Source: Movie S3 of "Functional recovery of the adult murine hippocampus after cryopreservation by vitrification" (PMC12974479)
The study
The authors load brain slices from adult C57BL/6J mice (3 to 9 months) stepwise with a cryoprotectant mixture called V3 (dimethyl sulfoxide, ethylene glycol, formamide and polyvinylpyrrolidone), cool them to cryogenic temperature, rewarm them and examine the tissue. The aim is vitrification, meaning solidifying as a glass without ice.

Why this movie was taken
It belongs to a series in which the final V3 concentration and the rewarming speed are varied. Here a horizontal slice (350 µm in the standard protocol) was loaded to 53% w/v V3, cooled, covered with isopentane at -160 °C and rewarmed slowly. It is a single stereomicroscope view, lit from behind, with no stain or fluorescent marker. Glassy tissue lets light through and looks transparent; crystallized tissue looks dull and opaque. The slice lies on a polyester mesh; mesh size 74 µm gives the scale. No clock or temperature is printed in the frames, and the real duration is not stated.

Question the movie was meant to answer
At this concentration, is there visible evidence of ice in the slice after cooling or during slow rewarming, and if so, where and when?

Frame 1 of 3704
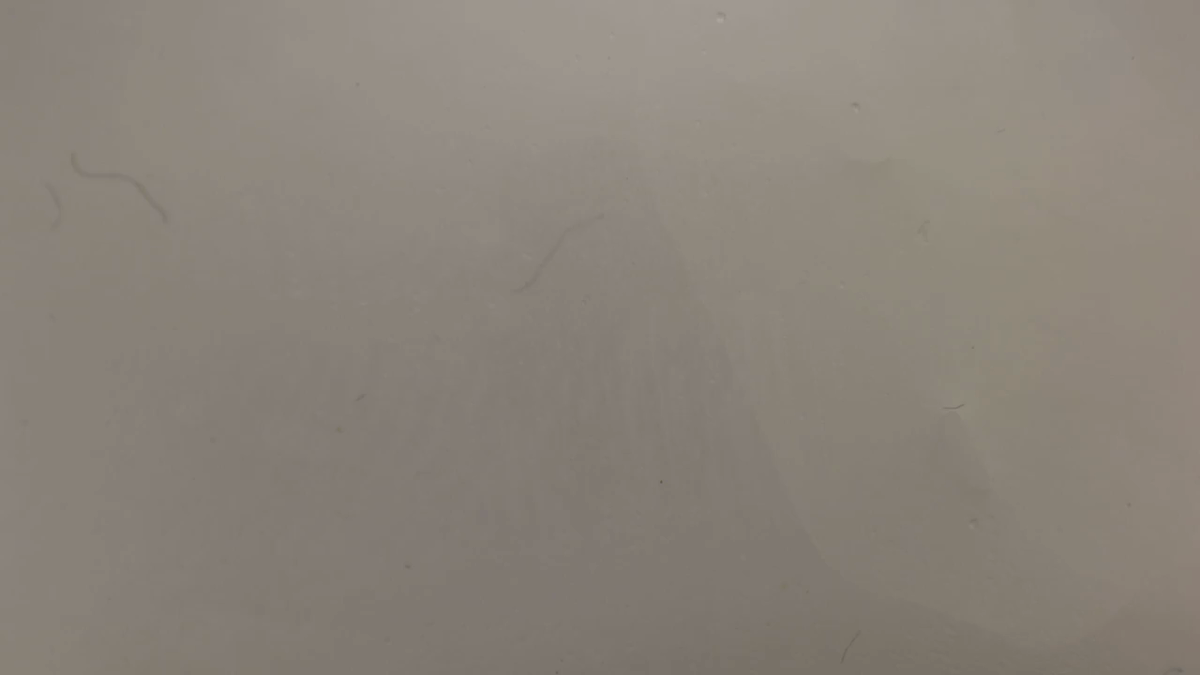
The system is a slice of adult mouse brain, a thin sheet of neurons, glia, myelinated axons and capillaries, most of whose mass is water held in cells and the narrow spaces between them. In untreated tissue, cooling lets that water crystallize. Ice that starts outside the cells draws water out of them, concentrates solutes and pushes membranes and synapses apart, while ice inside cells damages them directly. V3 is meant to prevent this: dimethyl sulfoxide, ethylene glycol and formamide enter cells and interfere with water's hydrogen bonding, while the polymer polyvinylpyrrolidone probably stays mostly extracellular. With enough solute, viscosity rises until the liquid sets as a glass before crystals can grow. Slow rewarming is often the harder test, because nuclei formed silently during cooling can grow once the glass softens. The movie asks whether 53% V3 suppresses both steps, with opacity as the sign of ice.

No brain tissue can be identified yet. I see no slice outline, grey or white matter pattern, or supporting mesh, only an even, backlit field with faint, broad shading and a few stray fibres. The slice has probably not been brought into view, so this brightness says nothing about whether the tissue is glassy.

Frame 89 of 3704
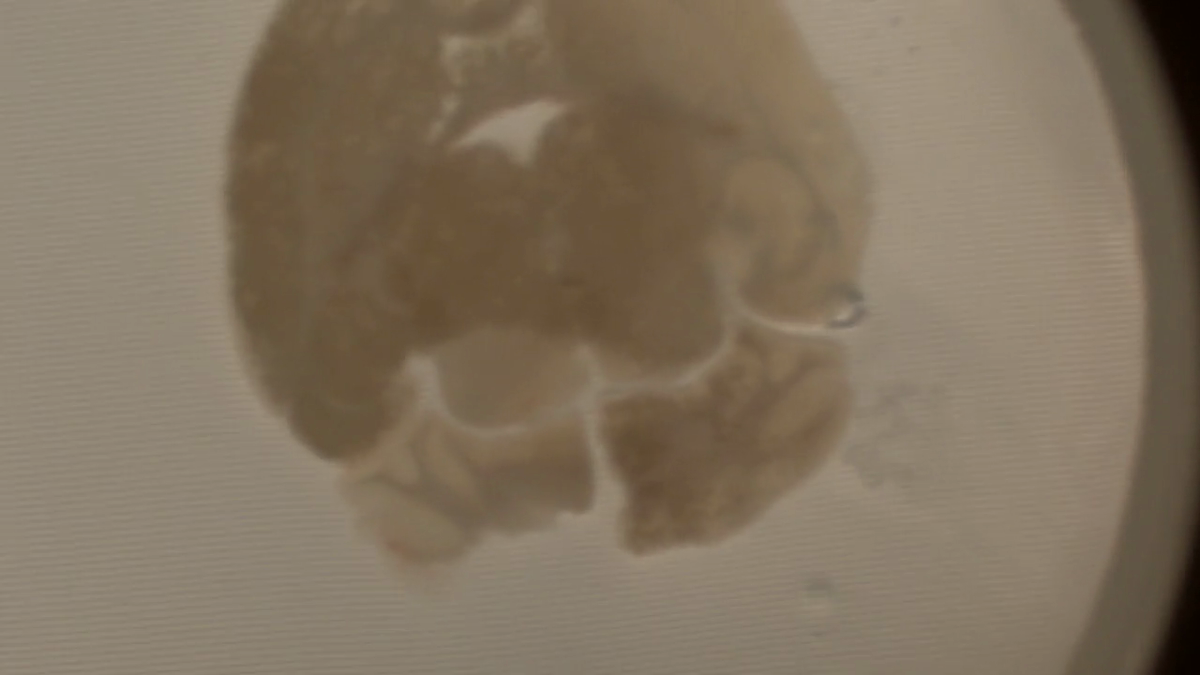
The brain slice is now in view and is already optically uneven, so different regions scatter light differently. It arrives within a few frames, at first as a blurred dark shape, so I did not see this pattern form. One hemisphere, the thalamus and half of the midbrain look dull. The opposite lateral cortex and hippocampus pass more light, so the hippocampal curl is readable. The midbrain half next to the dull hemisphere is pale, and so is the hindbrain piece (probably cerebellum) on that same side, compared with its partner.

Myelin scatters light too, but fibre tracts are roughly mirror-symmetric, so myelin alone should not make one hemisphere so much duller. If the slice is already cold, ice in the dull regions is a candidate, perhaps where V3 equilibrated less fully. Uneven loading without ice, slice tilt or local thickness could look similar. The medium around the slice stays clear, showing no gross crystallization there. Whether the dull regions spread or clear on rewarming will help decide.

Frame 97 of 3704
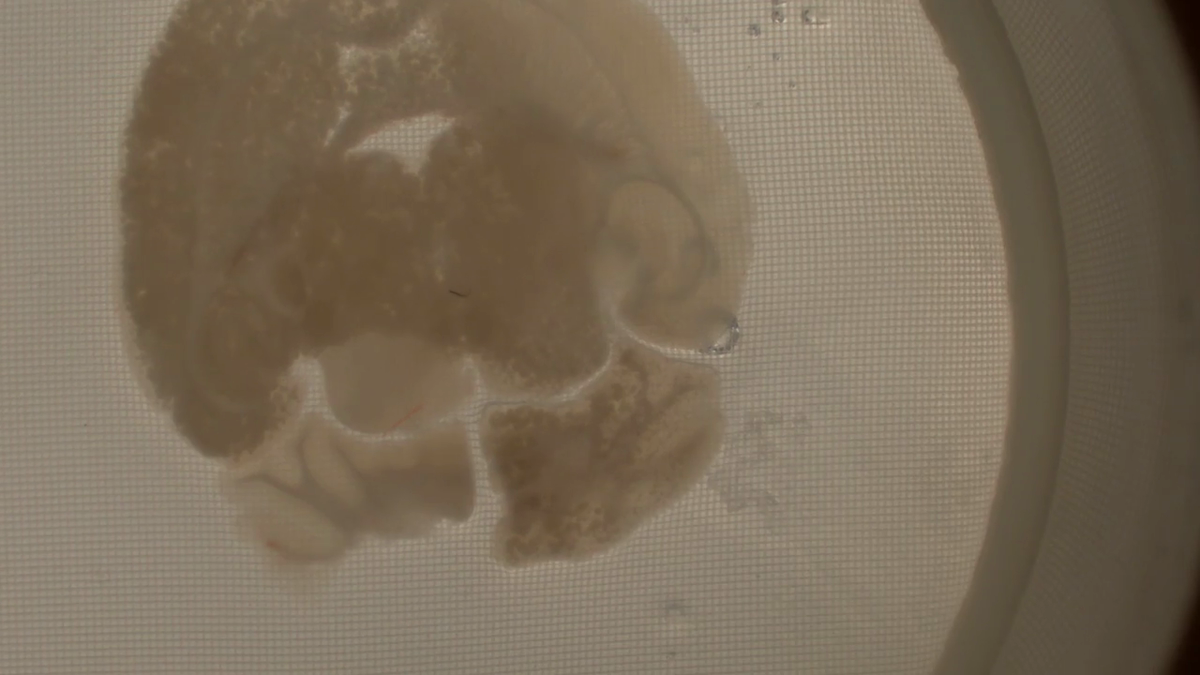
The dull tissue now looks more like brain that has partly crystallized than brain that is simply thick or unevenly loaded. The slice itself probably did not change over these few frames: it shifted in view and came into focus, exposing texture that blur had hidden. The opaque hemisphere, the septum and one cerebellar piece are granular, with ragged margins and small clear islets that ignore anatomical borders. Scattered ice nuclei, each growing until it meets others or runs short of free water, would produce this patchwork; tilt or graded V3 diffusion should give smoother shading.

Fibre tracts add a second clue. In the dull hemisphere the tract beneath the cortex and those around the hippocampus are pale against darker grey matter; on the clear side the corresponding tracts are dark, as expected from myelin. Grey matter scattering more than myelin suggests ice in water-rich tissue, which a surface film would not explain. The clear lateral cortex, where mesh shows through, its hippocampus, the paler cerebellar piece and the midbrain half beside the dull hemisphere are smooth and probably glassy; that midbrain half meets dull tissue at an abrupt edge. The mesh stays sharp through the surrounding medium, so any ice is mainly in the tissue. When it formed is still unknown; it was present before this view began.

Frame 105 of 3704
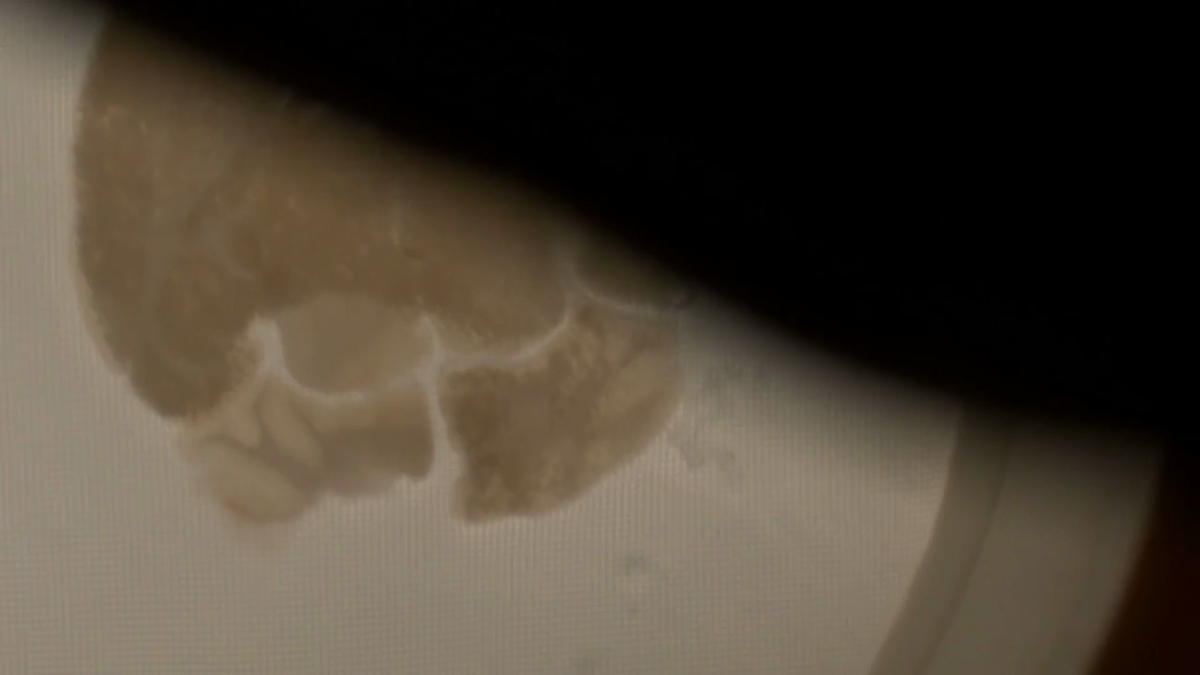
The slice shows no detectable change in state over these few frames. An opaque object, probably a hand or vessel, passes over the forebrain and the clear lateral cortex, so the darkness there is blocked light, not ice. Where tissue remains visible, the dull hemisphere, the smooth midbrain half with its abrupt edge, the paler cerebellar piece and its granular partner keep their borders, though softer focus hides the fine grain. Nothing is visibly growing or melting, as expected if the tissue is still cold enough for high viscosity to hold crystals and glass in place.

The object has no visible tip or stream of liquid, so there is no sign that it is delivering the isopentane. The dull patches therefore probably predate slow rewarming, which points to ice formed during cooling.

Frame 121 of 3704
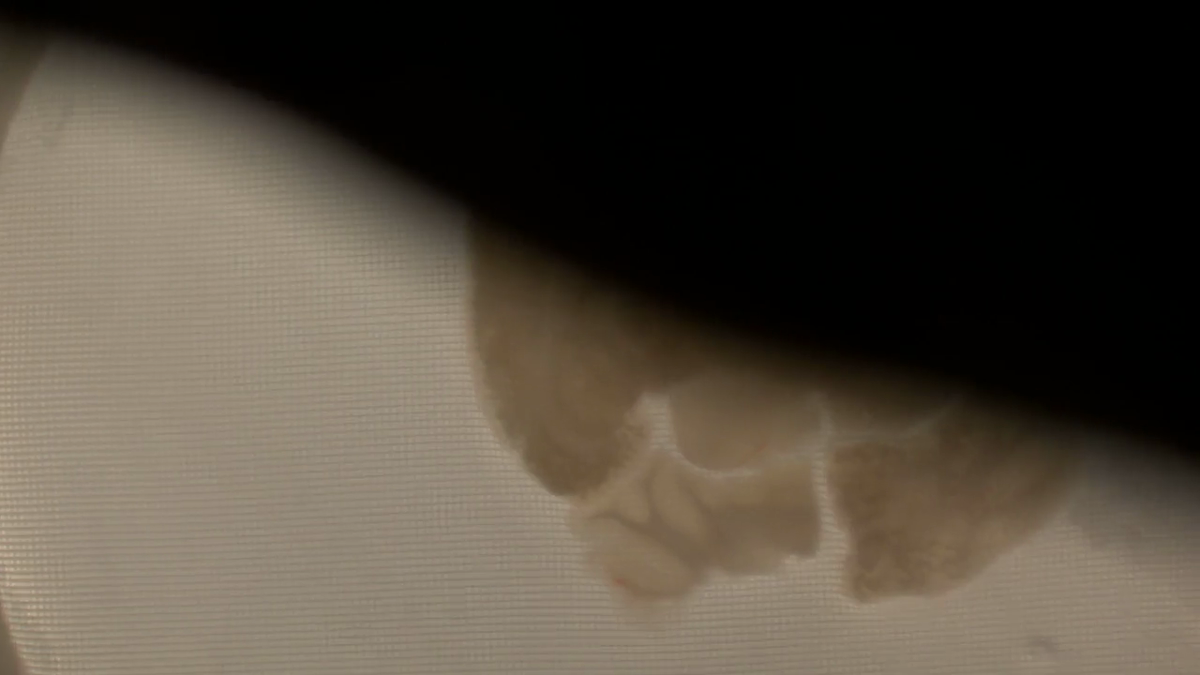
The slice shows no clear new freezing or melting, and its pieces keep their shapes and spacing while slice and mesh ring shift together. That fits tissue held rigid in glass and ice, though tissue simply resting on the mesh would move the same way. The paler cerebellar piece stays smooth, with its branching dark bands, probably white matter, still distinct. The midbrain also stays smooth, so neither shows ice spreading in from its dull neighbours.

The granular cerebellar piece is less certain. Its pale lateral patch and clear islets were still present when the object briefly drew back, but now the piece looks more evenly dull. Crystals could have filled in the remaining glass, but the change coincides with the move, softer focus and shadow at that edge, so I would not count it as growth yet. The clear lateral cortex and hippocampus were still translucent when last exposed and are now hidden. An unobstructed view of both regions will settle this.

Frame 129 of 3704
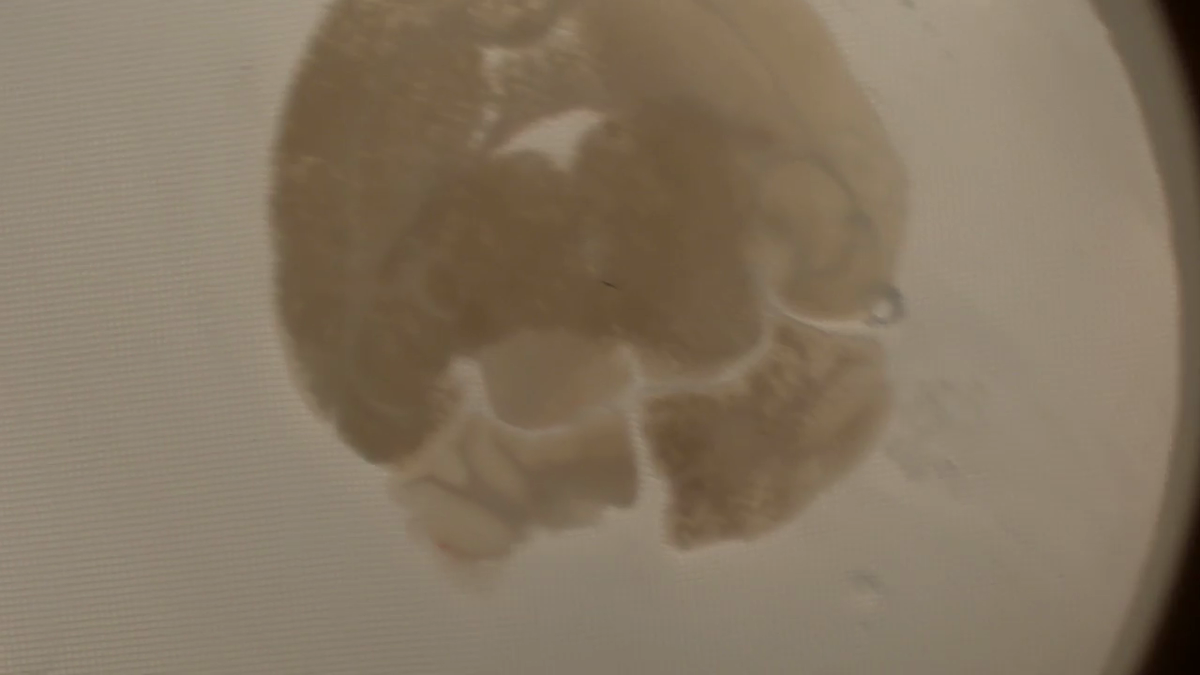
The slice has kept its two states side by side: the unobstructed view shows neither further freezing nor melting. The lateral cortex and hippocampus on the clearer side are still translucent, with the hippocampal curl and its dark fibre bands readable, and the midbrain and paler cerebellar piece remain smooth. The granular cerebellar piece still has its pale lateral patch and clear islets, so the even dullness I noted last time was shadow and blur, not crystal growth.

Abutting dull and clear tissue without the boundary advancing suggests that the remaining liquid is too viscous for water to reach the crystal surfaces, as expected near or below the glass transition. A fixed difference in scattering without ice would also stay put, so clearing on warming remains the better test. The clear regions could still hold nuclei too small to scatter light, and slow rewarming would give those time to grow.

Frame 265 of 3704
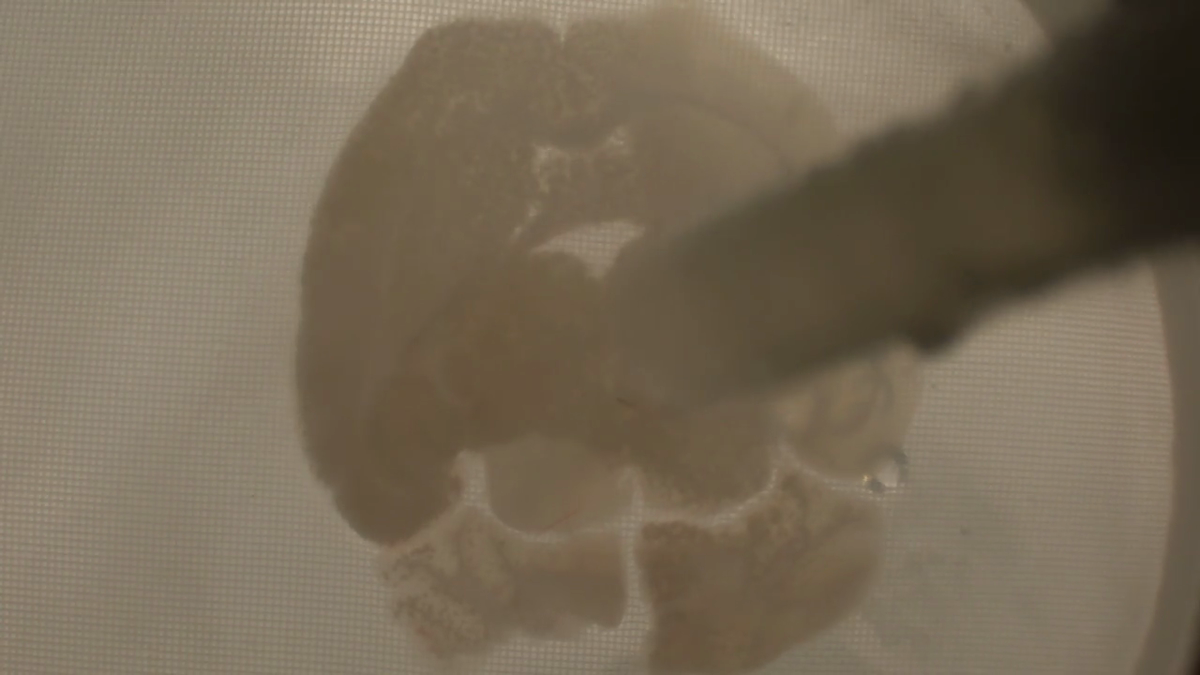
The slice begins to change before anything is added: fine dark specks build up in the lateral lobules of the smooth cerebellar piece, which had looked glassy. They thicken gradually over the later part of the interval while nothing touches the slice. Ice nuclei growing as the exposed tissue warms a little would do this. Frost settling from the air is an alternative, though it would more likely dust the whole surface. Elsewhere the state holds. The dull cortex passes about 60% of the light seen through bare mesh and the translucent cortex about 87%, the tract beneath the dull cortex stays pale, and clear islets cross the frontal midline without following anatomy.

At the end a hollow, frosted pipette reaches over the slice and streaks of liquid cross the field, almost certainly the cold isopentane. The frontal islets and the grain of the other cerebellar piece lose contrast at once, so part of that texture was probably scatter from an uneven surface. The cerebellar specks and the dull hemisphere persist under the liquid, as ice within the tissue should. Because the dull regions predate the isopentane, they most likely formed during cooling, although slight warming during handling cannot be excluded.

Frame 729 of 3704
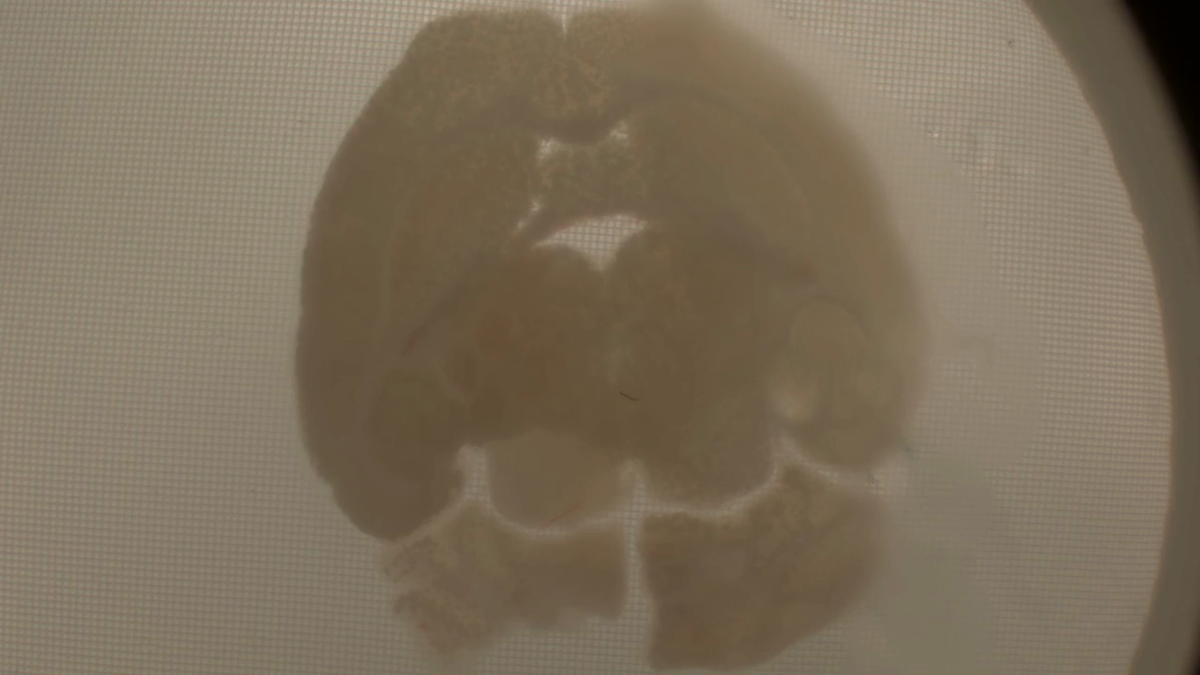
The translucent cortex and hippocampus begin to dull, the first loss of light from glassy tissue since the isopentane went on. They hold at first; then, from roughly frame 500 to 600, the hippocampus falls from about 80% to 74% of the bare-mesh light and the lateral cortex from about 92% to 86%. The cortex that was dull from the start loses only a few percent. Nuclei left from cooling could be growing into light-scattering crystals as slow rewarming restores water mobility. With no temperature readout, that remains a guess. The border between the hemispheres grows fainter at the frontal pole, but farther back it stays plain, and the dull side still has pale tracts where its partner has dark ones. The cerebellar specks do not increase, as expected if the cold liquid first restored viscosity.

Over the same period the surroundings change. Beside the translucent cortex the mesh weave blurs, first at the tissue edge and then farther out, reaching specks that had stayed distinct, while the opposite mesh stays sharp, so focus alone does not explain it. The blurred zone stays bright, so it may be softened V3 spreading or a refractive layer in the isopentane rather than dense ice. Such a layer could add to the dulling near that edge.

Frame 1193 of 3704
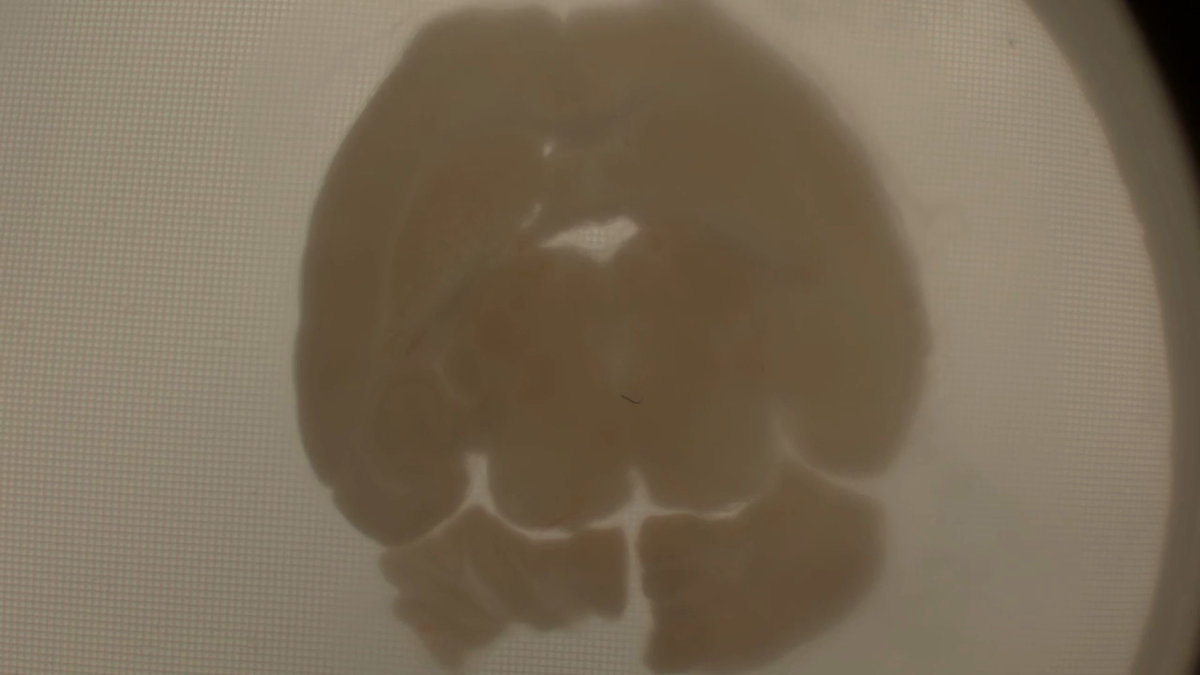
The slice is very probably devitrifying: water that stayed glassy or supercooled through cooling is crystallizing as slow rewarming makes it mobile, and tissue of both kinds converges on one opaque state. The translucent cortex falls from about 86% to 72% of the bare-mesh light and its hippocampus from 74% to 60%. The smooth midbrain half darkens to match the thalamus, and the cerebellar specks merge into even dullness. Glassy regions on both sides dull together, with no front sweeping across, as expected if many small nuclei left from cooling grow at once throughout the tissue.

The hemisphere that was dull from the start changes least, from about 61% to 55%, because it probably held most of its ice already. Its clear frontal islets persist longest and fill in towards the end. The dark tract around the once-translucent hippocampus almost vanishes, which fits grey matter coming to scatter as strongly as myelin, while tracts on the dull side stay pale.

The surroundings stay bright and a fibre over the slice stays sharp, so neither lamp dimming nor gross defocus explains this. The cortex keeps dulling while its outer edge sharpens, so the refractive layer is not the main cause. Later clearing would support ice melting.

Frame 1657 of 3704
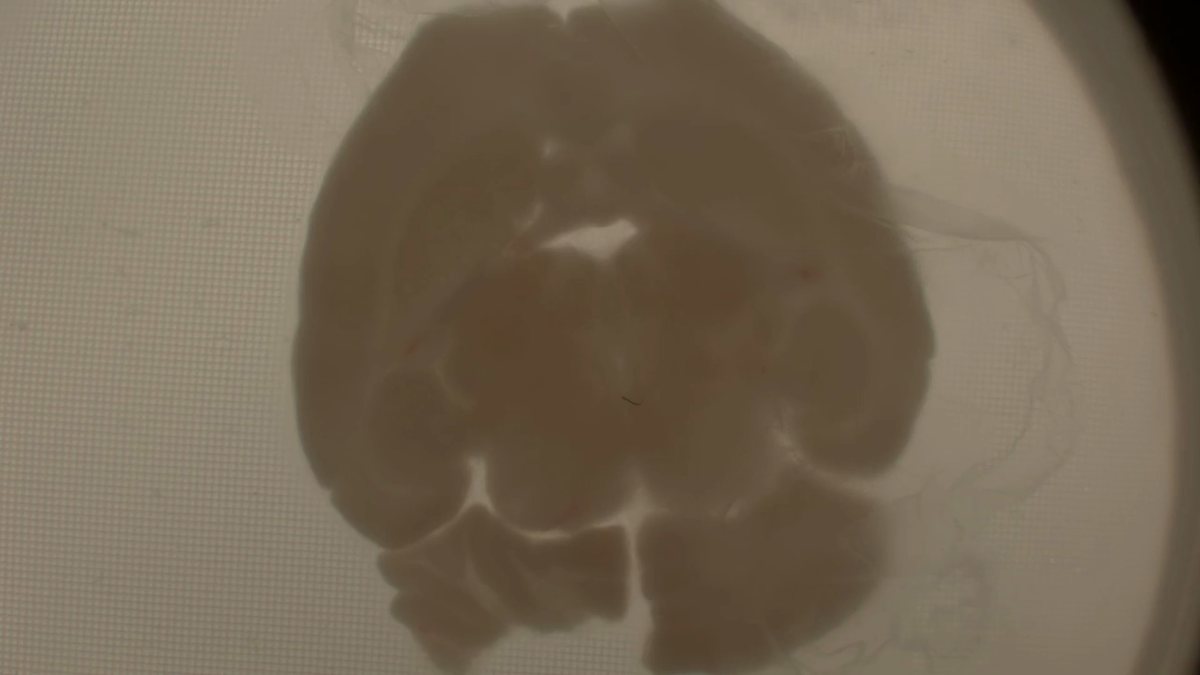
Ice has probably finished building up in the slice, with the last gain mostly in the once-translucent grey matter. Its cortex falls from about 72% to 65% of the bare-mesh light and its hippocampus from 60% to 55%, nearly all of it by frame 1500; the hemisphere that was dull from the start hardly changes. The tracts around the once-translucent hippocampus now stand out as pale bands, as those beside the opposite hippocampus already did. There the tracts were the darker structures while the tissue was clear. Myelin-rich tracts hold less water, so they should form less ice and scatter less than crystallized grey matter. A thinning film could reveal tracts, but would not readily reverse their contrast.

The tract pattern of the once-translucent side has thus become the one the dull hemisphere showed when first seen. That supports the view that the dull hemisphere was crystallized from the outset.

A transparent, wrinkled sheet also spreads from the lateral cortex and then largely settles. It is probably softened V3 rather than dense ice, and blurs the nearby cerebellar edge. The tissue shows no clearing that would mark melting.

